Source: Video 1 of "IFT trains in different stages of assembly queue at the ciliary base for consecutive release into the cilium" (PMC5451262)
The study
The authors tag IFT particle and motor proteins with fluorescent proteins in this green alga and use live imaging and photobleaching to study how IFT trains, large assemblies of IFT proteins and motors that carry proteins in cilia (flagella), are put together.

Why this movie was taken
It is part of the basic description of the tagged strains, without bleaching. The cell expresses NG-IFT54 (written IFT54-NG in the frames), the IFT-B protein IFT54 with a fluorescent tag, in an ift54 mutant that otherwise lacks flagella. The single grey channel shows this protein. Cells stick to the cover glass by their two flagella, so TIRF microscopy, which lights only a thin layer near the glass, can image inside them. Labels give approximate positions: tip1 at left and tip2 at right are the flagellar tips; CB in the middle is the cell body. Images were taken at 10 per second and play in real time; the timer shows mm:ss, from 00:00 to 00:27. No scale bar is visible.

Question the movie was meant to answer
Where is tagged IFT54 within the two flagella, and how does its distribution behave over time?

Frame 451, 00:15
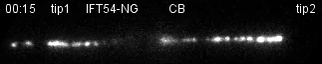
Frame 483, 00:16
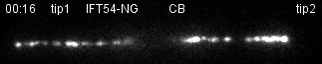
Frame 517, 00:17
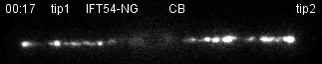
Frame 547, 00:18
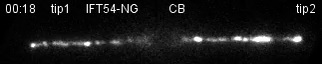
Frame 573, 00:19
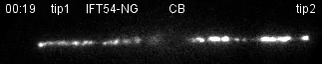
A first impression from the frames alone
A held IFT54 patch marks the leading flagellum in both glide directions. Seen: as the cell glides toward tip 2, one IFT54 patch stays almost fixed on the glass while the tip slides on by about a quarter of a flagellar length. During the earlier glide toward tip 1, IFT54 lingers similarly in flagellum 1. Known: other work on gliding cells links return trains held by glass-bound membrane glycoprotein to dynein-2 pulling. Inference: these patches are force-producing adhesions, and the direction depends on which flagellum holds one. Whether a patch that lasts seconds is one stalled train or a site through which protein exchanges is unresolved. A height difference or a fixed bright zone of TIRF illumination could imitate it.

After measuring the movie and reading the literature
Glass-fixed IFT54 patches in one gliding cell
In one alga sliding over glass, clumps of a flagellar transport protein stayed fixed on the glass and were strongest in the front flagellum in both of its two slides, which fits a published mechanism in which stalled transport trains pull the cell.

This is one cell, with two glides and one reversal, and no marker of force or adhesion. Within that limit the first reader's observation is right. In 2 of 2 glides the strongest glass-fixed IFT54 patch lies in the leading flagellum.

Chlamydomonas glides with one flagellum in front. Here the cell glides toward tip1 at about 5-11 s, stops, and glides toward tip2 at about 15-20 s. In the second glide a patch in flagellum 2 drifts only -0.7 px/s while the tip moves +6.5 px/s, and falls behind the tip by about a quarter of the flagellum. In the first glide flagellum 1 holds similar patches. When the kymograph is realigned at 15 speeds, the static peak is strongest at zero, the frame of the glass, in both leading flagella (prominence 82 each). Trailing flagella give 26 and 44, and for the second of these other speeds do slightly better.

Two results narrow the interpretation. Trailing flagella also hold weaker patches. And the balance of static signal, although on the expected side in both glides at 8 of 8 settings, was as lopsided in the first rest (ratio 1.56, against 1.64 in the first glide; 2.50 against 1.79 after normalisation). The movie therefore does not show that the amount of held IFT54 decides whether or where the cell goes. At the reversal the flagellum 2 patch brightens and a flagellum 1 patch disappears close to the turn, but that is a single event.

A fixed band of light is unlikely for the main patch, because the same spot is dim earlier. Closer contact with the glass is not excluded: the test using passing trains is spoiled by clipped pixels, in 61-100% of frames at the main patches.

The likely mechanism is published. Shih et al. (PMC3679542) showed, across many cells, that retrograde IFT trains paused on the glass precede gliding and pull the cell through dynein-1b, and that paused trains in both flagella can hold it still. What remains here is another tagged IFT-B protein doing the same thing. Force, adhesion by FMG1-B and retrograde origin are carried over from that work, not seen.

The source paper, in the passages searched and eleven figures opened, mentions and shows stationary IFT but does not link it to gliding. Videos 6-8 show no usable gliding. Whether a patch exchanges protein needs bleaching of the patch.

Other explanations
(1) Closer contact with the glass without force, about 10%. It should also brighten passing trains. Their fluctuation is not larger at the patches, but clipping affects all main patches, so that test does not decide.
(2) Passive IFT54 aggregates or stalled trains bound to the glass without pulling, about 10%. Weaker patches in trailing flagella and patches during rests fit this.
(3) Fixed TIRF illumination, about 4% for the main patches. Against: x = 262-270 reads 39-88 in nearly all of 1-13 s and 130-169 at 14-20 s. Not excluded for x about 214, which is bright in most epochs.
(4) A moving retrograde train that matches glide speed by chance, about 1%: glass speed gives the strongest static peak in both leaders.

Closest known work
PMC3679542 (Shih et al. 2013, eLife; text opened; its figures could not be viewed). Same: single or multiple IFT trains paused relative to glass in the leading flagellum, before and during gliding; paused trains in both flagella in immotile cells; reversals tied to paused trains. They counted many cells and tested dynein-1b by mutant and inhibitor. Different: IFT54 rather than IFT20/IFT27, and patches of about 6-11 s. Left as new: only another tagged IFT-B protein and one cell's timing. Seen in search but not opened: PMC12021028, PMC7759384, PMC5662288.

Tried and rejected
Patch exclusive to the leading flagellum: rejected. Summed IFT54 balance as a predictor of gliding: tried at 8 settings; right side in both glides but similar imbalance at rest, so dropped. Train-fluctuation test against close contact: undecided because of clipping. Illumination band: rejected for x about 266 only. Duplicate frames removed; tip1 dims at about 9-10 s and was interpolated. Videos 6-8: no usable gliding.

